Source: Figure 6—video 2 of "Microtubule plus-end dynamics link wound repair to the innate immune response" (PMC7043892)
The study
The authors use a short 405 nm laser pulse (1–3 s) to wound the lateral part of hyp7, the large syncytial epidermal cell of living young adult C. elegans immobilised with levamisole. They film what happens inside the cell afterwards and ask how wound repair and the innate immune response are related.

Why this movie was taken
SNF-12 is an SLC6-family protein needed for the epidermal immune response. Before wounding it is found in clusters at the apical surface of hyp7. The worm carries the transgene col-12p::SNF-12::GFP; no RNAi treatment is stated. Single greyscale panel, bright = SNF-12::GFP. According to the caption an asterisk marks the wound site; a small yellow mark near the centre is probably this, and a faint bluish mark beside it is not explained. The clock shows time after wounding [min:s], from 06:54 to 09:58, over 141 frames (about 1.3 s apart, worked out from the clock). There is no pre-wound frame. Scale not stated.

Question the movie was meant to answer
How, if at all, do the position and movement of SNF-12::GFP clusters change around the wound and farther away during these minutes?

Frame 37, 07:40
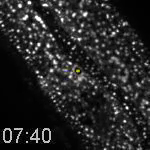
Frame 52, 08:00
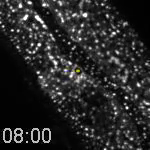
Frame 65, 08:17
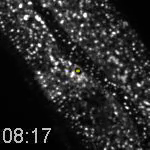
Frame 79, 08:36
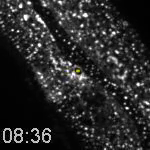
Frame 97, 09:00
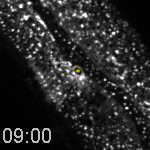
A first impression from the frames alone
Discrete SNF-12 clusters give way to smooth signal on the far side of the strip while nearby puncta stay sharp. Seen: several bright round puncta next to the strip on the opposite flank are distinct at 06:54. From roughly 07:30 to 08:30 they break into finer spots, and afterwards the patch is mostly smooth, finely textured signal. One bright punctum inside the same area and the small puncta in the adjacent strip stay sharp to the end. Inference: these sharp puncta act as an internal focus control and make pure defocus less likely, though surface tilt over a short distance is not excluded. The clusters may be disassembling into diffuse membrane protein or small vesicles across a boundary from the wound. That would be a second response, cluster dispersal, without movement toward the injury.

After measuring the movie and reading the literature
Fading clusters, probably a slow focus change
Bright protein clusters beside the seam strip fade into smoother signal in this one movie, but many clusters elsewhere also fade while others appear, and the paper's own depth series looks alike over about half a micrometre, so a focus change is likelier than a wound response, though not proven.

The deciding test, a z-stack of this worm through time, is not available, and no second wounded SNF-12 movie is supplied. Everything below is one worm.

SNF-12 sits in clusters at the very top of the epidermis. The first reader saw clusters beside the seam strip, across from the wound, turn into smooth signal, and proposed a remote response: dispersal without movement to the injury.

The fading is real. In the band next to the strip 17 of 23 clusters end below half their peak, against 4 of 17 in the strip, and patch contrast falls while mean signal does not. It is not special to that place. Picked early, 13 of 21 clusters there fade, but so do 12 of 22 on the wound side of the strip and 10 of 15 at the far rim; and 11 of 21 clusters present late in the same band were dim at the start. Spots become finer over both flanks. Loss comes in frames 73-132 and along the strip.

The inference rested on sharp strip puncta as a focus control. The paper's z-series undermines it: flank SNF-12::GFP clusters mostly disappear within 0.6 um except at the outer margin, and in a second series puncta in the dark band are still visible at -0.6 um while the flank has become smooth. Sharp puncta beside a smooth flank is thus obtained by depth alone. Whole-worm signal also rises and then falls, and on the affected flank the peak time follows distance from the strip rather than from the wound.

Several results oppose a simple focus account. Around the 17 faded clusters total signal is unchanged (median 1.00), which the reader predicted for dispersal. Amount of loss relates to wound distance about as well as to strip distance. The far rim peaks first instead of last, so tilt or deformation is required. Pooled over both flanks, timing is not significantly linked to the strip. My draft argument that nearly every cluster peaks mid-movie is withdrawn, since 182 of 251 static control clusters do so too. Conserved signal is itself ambiguous: blur, cytoplasm or newly arriving clusters would also fill the disc, and background rose while clusters were still brightening.

The paper reports recruitment to the wound and no remote dispersal; three searches found none. I put a focal effect at about 65%, dispersal at about 17-18%, and true turnover or movement at about 12%. Fast z-stacks through the apical micrometre, wounded and unwounded, would decide.

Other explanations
Cluster dispersal into diffuse or finely vesicular signal (about 0.18). For: conserved total around 17 of 17 faded upper-near clusters taken as a median (1.00), and level between clusters rising from 27 to 38. Against: background and cluster excess rise together until frame 60 (27 to 34; 21.1 to 27.4); around faded clusters on the wound side the total falls to 0.79 (n=11) and 0.82 (n=12); 11 of 21 late clusters in the band are new or brighter. Conservation is confounded, because deeper cytoplasm, blur or incoming clusters also fill a 6 px disc. 

True turnover or short movement of clusters within the tissue (about 0.12). For: clusters both vanish and appear, and recruitment is under way at this time. Against: the named bright blobs fade within about 1-1.5 px. 

Bleaching or display scaling as main cause (about 0.05). Against: mean ends above start and zones differ. 

Large roll: strip spot 'b' moves 0.2 px; small tilt stays open and is part of the best explanation.

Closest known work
PMC7043892 (source, opened) is nearest: same protein and wound, movement to the wound (0.007 um/s, n=40); differs in reporting no remote dispersal; its supplement 1 z-series gives a similar appearance by depth alone. PMC10010689 (meisosomes, opened at passages): apical membrane microdomains of the lateral epidermis, citing PIP2 reorganisation on wounding; no SNF-12 dispersal in the passages shown. Not opened, abstract openings only: PMC13762749 (ESCRT-III in epidermal wounds), PMC7855202 (wound review). Three searches returned no remote SNF-12 dispersal. What would be left as new is only the untested dispersal.

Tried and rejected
Interior-peak argument, used in my first draft: dropped. It holds for 132 of 142 clusters here but also for 182 of 251 in the static control, so it says little. 

Stricter rise-and-fall (both ends below 0.8 of peak): 79 of 142 against 5 of 251 in control, but the control is shorter; in matched 79 s windows it is 13, 7 and 2 of 142, and it depends on when clusters are picked (43 of 130 early, 39 of 123 late). Not used as proof. 

Blob survival with a 3 px maximum window found 0-5% loss in the affected band although blobs visibly fade: it failed its positive control and was replaced. 

First drift registration was biased by the burnt-in mark; repeated away from it. 

Strip puncta as focus control: rejected. 

Total-signal test: favours dispersal near the strip, but confounded.

